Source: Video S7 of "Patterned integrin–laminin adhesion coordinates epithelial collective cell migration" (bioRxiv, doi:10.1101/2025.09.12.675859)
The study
The authors use the zebrafish posterior lateral line primordium, a cohesive group of epithelial cells that travels along the trunk under the skin and deposits neuromasts (sensory organ clusters) linked by chains of interneuromast cells. They mutate integrin receptors and laminin, a basement membrane component, to test their roles in this movement.

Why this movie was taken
It is a live recording of one embryo lacking both laminin α5 and integrin α6b (label: lama5 -/-; itga6b -/-). Single greyscale panel. The marker is not printed, but is most likely cldnb:GFP, a membrane-targeted GFP that outlines lateral line cells and also labels skin cells. According to the methods, such time-lapses are spinning-disc z-stacks (5 µm spacing), generally shown as maximum projections, one every 10 min at 28°C, starting at about 26-30 hours post fertilisation. The leading side of the primordium is to the right. Printed clock 00:00 to 14:50 h; scale bar 50 µm. The red arrow was added by the authors.

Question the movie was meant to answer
How do the shape, leading edge and position of the primordium behave over time when both proteins are missing?

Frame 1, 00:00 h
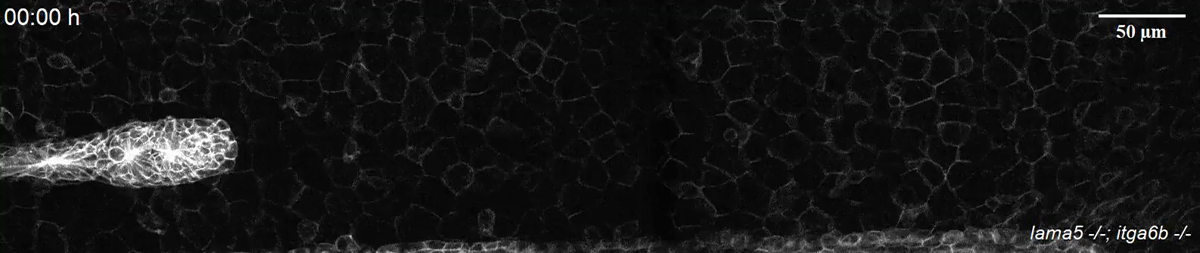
The primordium is a cohesive epithelial cluster, normally over a hundred cells, that crawls between the skin and the trunk muscle. Known work gives its guidance: cells follow a stripe of the chemokine Cxcl12a through Cxcr4b, while rear cells take the ligand up through Ackr3b, so the group makes its own gradient. Wnt signalling keeps the leading cells less organised, and FGF gathers trailing cells into rosettes that become neuromasts. To move, cells must also turn actomyosin force into traction. Integrins can link the cytoskeleton to basement membrane laminins, and α6-containing integrins are laminin receptors. Removing both laminin α5 and integrin α6b therefore tests grip rather than guidance, although other laminins and integrins may still provide some hold.

At the start, the mutant primordium is assembled and polarised: its densely packed cells form one continuous cluster with a blunt, rounded front and a narrowing rear. Membrane signal converges on bright foci along its midline, probably the constricted apices of rosettes, so epithelial organisation does not obviously require either protein. Ahead, large polygonal skin cells cover the unentered path, with a few small rounded cells of uncertain identity among them. Whether the primordium can advance and keep this shape cannot be judged from one frame.

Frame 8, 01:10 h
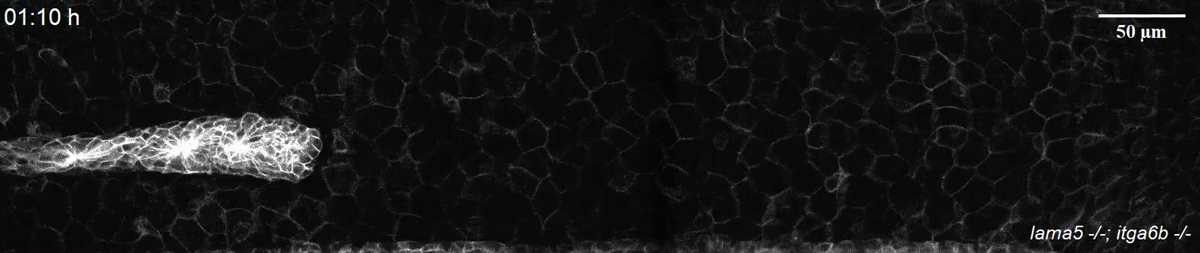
The double mutant primordium can still crawl. Its front advances about 48 µm in 70 min at a fairly even pace, passing beneath skin cells that largely hold their places, so this is migration rather than drift of the tissue. About 40 µm/h is slower than many reported wild-type rates, but no control is shown here. Guidance and force production evidently persist, and the remaining traction probably comes from other integrins, other matrix proteins or contact with the skin.

The leading edge keeps changing shape, from blunt to pointed to angular with projecting corners, and is blunt again by 01:10. Single cells may be gaining and losing hold unevenly, although membrane label alone cannot show adhesion.

The two forward rosette centres travel with the front and stay distinct, while the rearmost one moves only about 10 µm. The cluster therefore lengthens as its rear lags, consistent with the approach of neuromast deposition, although no cells have separated yet.

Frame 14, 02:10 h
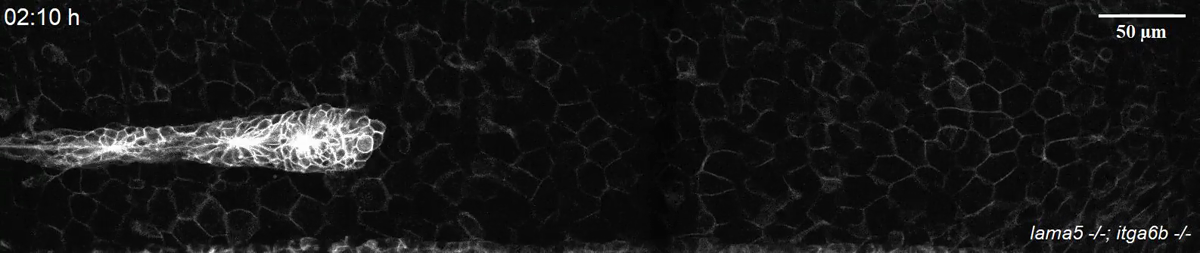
The double mutant primordium keeps crawling at nearly the same pace: its front gains about 37 µm in this hour, in similar steps from frame to frame, with no stall or retreat. Whatever grip remains without laminin α5 and integrin α6b is therefore enough for sustained traction so far.

The two forward rosettes keep up with the front. The rearmost advances only about 23 µm, so the stretch of cells behind the forward pair lengthens and thins. Slower rear cells being pulled along by cell-cell junctions would explain this, and it fits approaching neuromast deposition. This rosette moves faster than in the previous interval, however, and remains connected, so it has not yet been deposited.

The leading edge still alternates between pointed and blunt. By 02:10 a large round cell sits right at the tip, perhaps rounding up for mitosis, which is common in the primordium, or perhaps poorly spread because its grip is weak. Membrane label alone cannot separate these; a division in later frames would.

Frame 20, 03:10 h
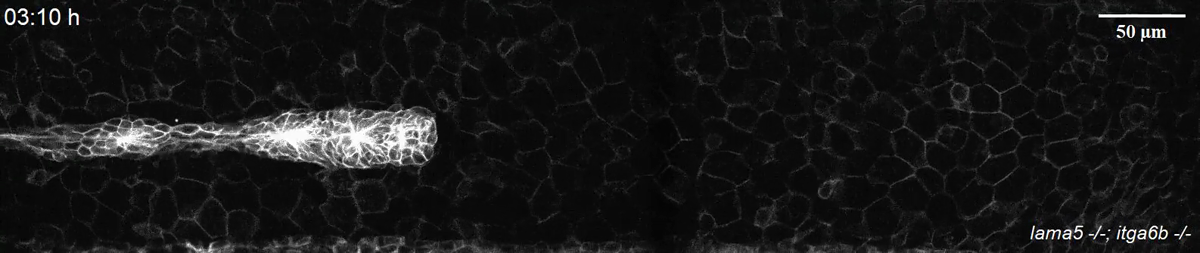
The double mutant primordium is renewing its rosettes as it leaves its rear group behind. From about 02:50, membrane signal gathers into a new focus just behind the leading edge, with cells arranged radially around it by 03:10. This probably marks apical constriction in a new rosette, which in normal primordia depends on FGF signalling. Patterning therefore continues without laminin α5 and integrin α6b.

The front and the two established forward rosettes each advance about 30 µm, somewhat slower than before but without a stall. The rearmost rosette gains only about 10 µm, and the band of cells between lengthens and narrows slightly, from about 22 to 19 µm, remaining several cells across. This looks like neuromast deposition in progress, with the band probably becoming interneuromast cells, although everything remains connected.

The round cell at the tip is gone by 02:20, with smaller cells in its place, favouring mitosis over lasting poor spreading, although the division itself was not resolved. The leading edge still remodels, from pointed at 02:40 to nearly square at 03:10.

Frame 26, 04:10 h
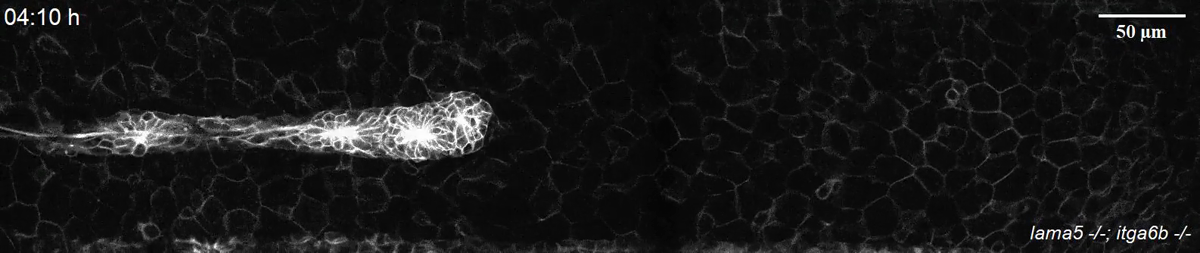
The front of the double mutant primordium is starting to slow and veer. It gains about 31 µm this hour, as before, but roughly 21 µm comes before 03:40. Over the final half hour, the leading cells first form an angular edge with a projecting corner, and by 04:10 the tip is round and tilted to one side of its track. Uneven grip across the front could cause this, as could a local bend in the chemokine path; one deflection cannot tell them apart.

The new rosette persists as a distinct focus and, with the next one back, advances about 35 µm. Cells behind thus keep closing up while the edge slows, so the head is bunching slightly.

The third rosette from the front gains only about 26 µm and separates from its neighbour, perhaps the next to be left behind. The rearmost creeps about 10 µm, and its connecting cells stretch further without breaking. Force transmission and rosette renewal therefore persist in the double mutant, while the steadiness of the front now looks less certain.

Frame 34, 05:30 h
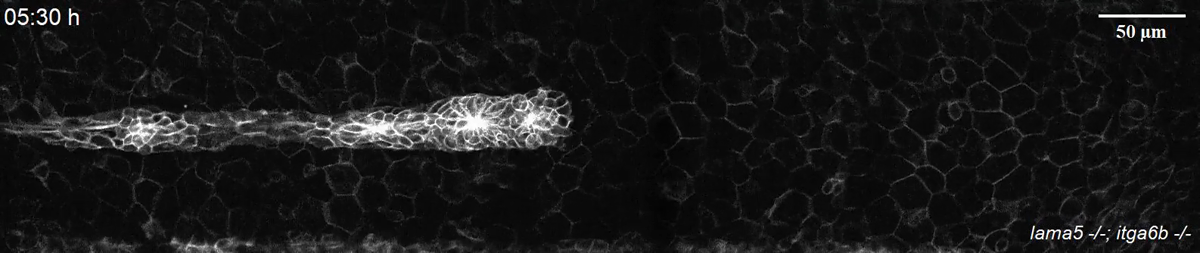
The double mutant primordium recovers its heading and keeps crawling, so the slowing and veer at 04:10 were temporary, not the start of a failure. The front gains about 46 µm in 80 min (roughly 35 µm/h) in fairly even steps. The tilted tip resolves into a centred taper by 04:40, where a leading cell extends a faint, broad process ahead, probably a lamella seeking traction. By 05:20 the edge is nearly square, with a corner projecting at 05:30. Protrusion and steering evidently persist without laminin α5 and integrin α6b, but no single edge shape lasts.

The rearmost rosette has now stopped, and its cells look broader and less tightly gathered around their centre. It is effectively being deposited as a neuromast. The cells joining it to the group do not thin into a slender strand: they flatten into a dim band about 20 µm wide, several cells across, with bright lines running along it that may be cell borders or the lateral line nerve. The probable interneuromast cells are therefore being laid down loosely, perhaps because their basal anchorage is altered. The third rosette from the front gains only about 20 µm, against about 30 and 40 µm for the two ahead, strengthening the idea that it is next to be left behind.

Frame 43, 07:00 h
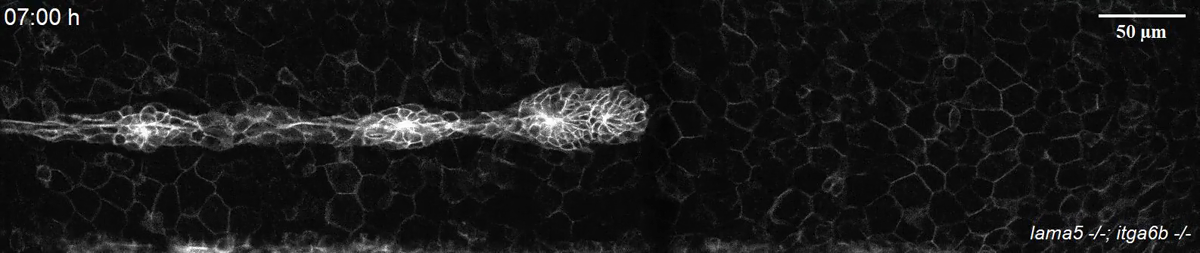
The double mutant primordium is shedding its next group of cells, and its head then slows. The third rosette from the front gains only about 16 µm in 90 min while the two ahead gain roughly 43 µm, so by 06:20 the cells between them have drawn into a narrow neck. This supports the earlier prediction that this rosette would be the next neuromast left behind. The neck lengthens without breaking, so its cells stay joined, although membrane label cannot report how much tension they carry.

The front covers about 33 µm by 06:20 but only about 11 µm over the next 40 min. The rosettes behind slow less than the edge, so the leading zone shortens and the front becomes blunter, while the head keeps a width of about 38 µm. Weak or fluctuating grip at the edge is a probable cause, and drag from the stretched neck is another; the earlier slowing was temporary, so this may be too.

The edge tapers at 05:40 and 06:20, then is blunt by 07:00. The stationary rear rosette again has a compact bright centre, so its earlier loosening was not lasting.

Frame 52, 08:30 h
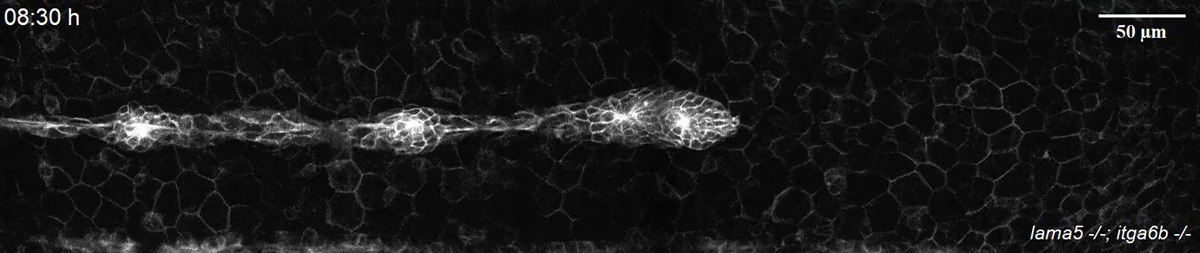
The double mutant primordium regains speed after another temporary slowdown. Its front covers about 9 µm in the first 20 min, then moves somewhat faster, gaining about 52 µm by 08:30 (roughly 35 µm/h). The third rosette from the front moves only about 3 µm, so it is now effectively deposited as a second neuromast. Cells between it and the head draw into a longer, thinner strand, probably interneuromast cells. The head speeds up while this strand is still attached and stretching, which weakens neck drag as the main cause of the earlier slowing; fluctuating grip remains possible.

The foremost rosette matures: its diffuse centre becomes a compact, bright focus by 08:20, with cells arranged radially, probably reflecting stronger apical constriction. Two rosettes now make up most of the shrinking head, and no new focus is evident ahead.

The edge goes from blunt to tapered at 07:30, rounded by 08:00, then narrow at 08:30. In the last 10 min the tip gains about 9 µm while the forward rosette barely moves, suggesting leading cells extend ahead of the group.

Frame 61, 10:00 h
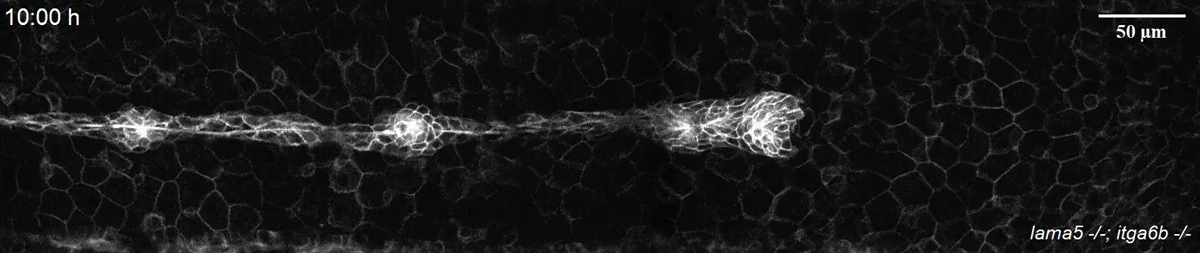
The double mutant primordium keeps advancing, but its leading edge becomes broad and uneven. The front gains about 37 µm in 90 min (roughly 25 µm/h), slower than the previous 35 µm/h but without a stall. Its tapered tip at 08:40 has spread into a broad, rounded edge by 09:00, with elongated cells fanning out from the foremost rosette. After partly tapering at 09:20, the edge squares off, and by 09:40 the cells at both flanks project past the middle. It is still notched at 10:00, with one flank ahead. Leading cells probably pull in diverging directions or grip unequally, though membrane label shows neither force nor adhesion.

The foremost rosette advances about 43 µm, more than the edge, so the cells ahead of it are compressed into a shorter zone. The rosettes themselves are unstable. The foremost centre blurs at 08:40 and is restored by 09:00. The second splits into two foci roughly 10-13 µm apart from 08:50 to 09:10, with a round cell between them at 09:00, and is single again by 09:20. In primordia with both proteins, centres can split or fuse when the front and rear move at different speeds (PMC12190344); a dividing cell could also part one briefly. The second rosette gains about 38 µm and lags only slightly. The neuromast left behind last stays in place, confirming its deposition.

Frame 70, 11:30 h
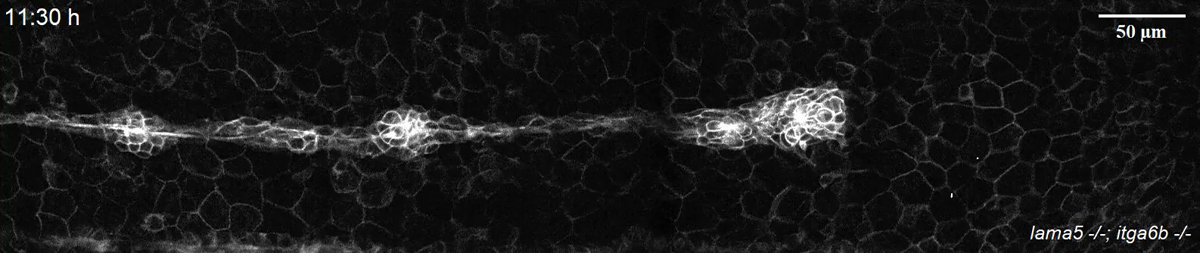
The double mutant primordium slows and its leading edge becomes lopsided. The front covers about 22 µm by 11:00, then only about 3 µm in the last 30 min, although earlier slowdowns were temporary. The notched edge evens out by 10:20, with elongated cells fanning from the foremost rosette. From 10:40 one flank leads while the other draws into an oblique point, and the edge widens to about 46 µm. By 11:20 that point is a thin process angled off the path, with rounded cells behind it where elongated ones had been. These cells have probably lost spreading and left a tether, suggesting unequal hold across the front. Division or cell death could also explain the rounding, including that of a large cell ahead of the rosette at 11:30.

Both forward rosettes advance about 25 µm, and the matching pace argues against imminent deposition of the second. Its centre again loses unity, though: from 10:10 it weakens while another focus brightens 13-22 µm ahead, and by 11:10 a single bright centre has returned. Apical organisation is therefore being rearranged and recovered while coordination at the edge weakens; the group stays connected throughout.

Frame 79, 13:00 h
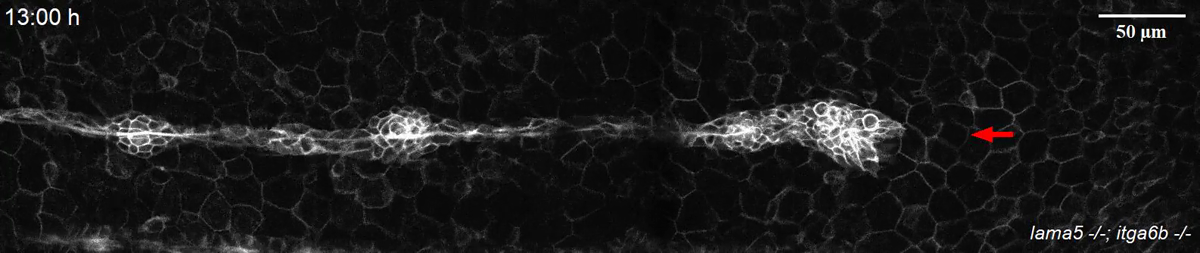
The double mutant primordium regains speed, but its leading edge splits between two directions. The front gains about 8 µm by 12:00, then about 25 µm over the next hour, so the latest slowdown was also temporary. The flank that had lost spreading re-extends by 11:40, and by 12:00 elongated cells fan across a broad edge. From 12:20 the edge divides into two prongs around a notch. One reaches along the track while the other splays obliquely away, still apart at 13:00 where the authors' arrow points at the front. A faint thin sheet now spans part of the gap between them, so leading cells are extending lamellae into the notch. Cells evidently still protrude but no longer share one heading. Uneven grip, uneven guidance or an obstacle in the path could each divide them, and nothing here separates these.

The foremost rosette gains nearly 30 µm and shifts about 10 µm toward the splayed flank, bending the head. The second gains only about 10 µm, nearly all of it before 12:20, so it is probably being deposited. The large round cell ahead of the rosette became two smaller adjacent cells by 11:40, favouring division over death there; two new round cells at 13:00 may also be dividing.

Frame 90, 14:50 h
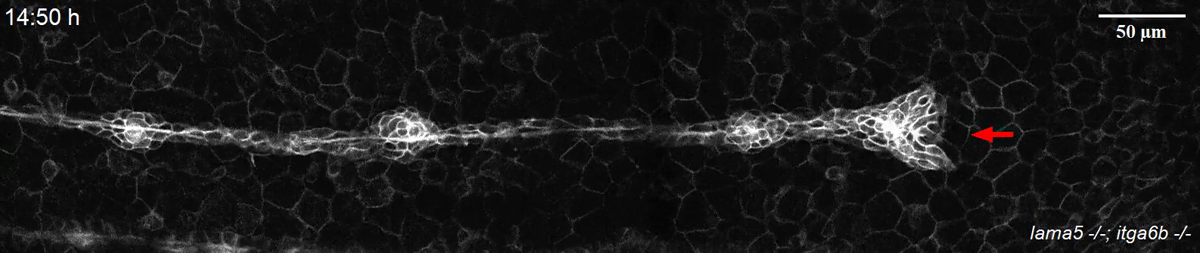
The double mutant primordium keeps moving, but its leading cells spread apart into a fishtail. At 13:10 a faint sheet fills the notch, and by 13:20 cells occupy it and the edge tapers, so the first fork closes. A notch reopens by 13:40 and persists, with elongated cells extending from the foremost rosette along both prongs, whose tips diverge to nearly 50 µm apart by 14:50. Advance is uneven: one prong gains about 37 µm overall despite a brief retreat near 14:30, while the other gains about 24 µm, almost all before 14:10, and then turns outward. Leading cells still protrude and stay joined to the head, so the defect is probably in holding a common direction. Altered guidance or an obstacle remains possible.

The foremost rosette advances about 24 µm, keeping a bright centre, while the second gains only about 3 µm and is effectively a third deposited neuromast, joined by a thinning strand. One round cell became two adjacent smaller cells by 13:10, supporting division.

Overall the front covered roughly 415 µm in 14:50 h: migration and deposition persist without laminin α5 and integrin α6b, but a coherent leading edge does not.

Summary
The primordium is a cohesive epithelium. In other work, its cells follow a self-made Cxcl12a gradient, convert actomyosin force into traction and gather into rosettes that are deposited as neuromasts. In this double mutant, the group starts as a compact, blunt-fronted cluster (00:00) and advances beneath the skin at about 36 µm/h until 03:10, when a new rosette appears behind the edge. It slows and recovers repeatedly, averaging about 31 µm/h from 03:10 to 10:00, but only about 18 µm/h afterwards. Three rosettes are left behind in turn, effectively stationary by about 04:10, 07:50 and 12:20. The probable interneuromast cells between the first two form a loose band about 20 µm wide that narrows only to about 15 µm, whereas those behind the next settle at about 11 µm. The second rosette's centre splits and recovers (08:50–09:20, and again 10:10–11:10). Meanwhile the edge alternates between blunt, tapered and square shapes, is notched by 10:00, splits from 12:20, briefly closes at 13:20 and ends as a fishtail. Residual traction, cohesion and rosette formation therefore persist without laminin α5 and integrin α6b, while the front eventually loses unity. Other integrins, other matrix proteins or the overlying skin, which the primordium needs in order to migrate (PMC7688310), probably supply the remaining grip.

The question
Without both proteins, the primordium remains connected and advances about 415 µm in 14:50 h (roughly 28 µm/h), with pauses but no lasting arrest. Its compact shape (00:00, 03:10, 07:00) shrinks and lengthens as neuromasts are deposited. Its leading edge becomes notched (10:00), lopsided (11:20) and forked (12:20–13:00), closes briefly (13:20), then diverges into two prongs nearly 50 µm apart (14:50, arrow). The group largely keeps to its path, so the striking defect is in frontal coherence. The movie answers the descriptive question clearly for this embryo. It answers the roles of the proteins only partly, because it contains no control and does not measure adhesion or guidance. In the study's companion recording, a sibling primordium covers about 2.4 times the distance of another double mutant and keeps a narrow, unforked front in the frames compared. That double mutant moves about as slowly as this one but stays rounded without a lasting fork, so slowing looks more general than splitting.

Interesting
1. The lasting split develops after the head has shrunk to about two rosettes, and the last one keeps a bright centre as the edge forks. Apical organisation may persist without basal coordination, too few cells may remain to hold the front together, or the cells may be passing an obstacle. The timing is clear, the cause uncertain. Count nuclei, label the tissue ahead and reduce head size by laser ablation in wild type and mutants.

2. Leading cells round up as one flank loses spreading (about 11:20), and some round cells are replaced by two smaller ones (11:40, 13:10). Division could locally weaken a poorly anchored edge. Division is fairly likely, its causal role speculative. Image nuclei and basal actin faster, and block mitosis.

3. The second rosette's centre twice breaks into separate foci and re-forms while the edge is spreading. Other work links splitting and fusion of centres to front and rear moving at different speeds (PMC12190344). Unsteady frontal pull could do this here, or a dividing cell could part the centre; I am unsure, with one embryo. Track centres with an apical marker and local speeds across genotypes.

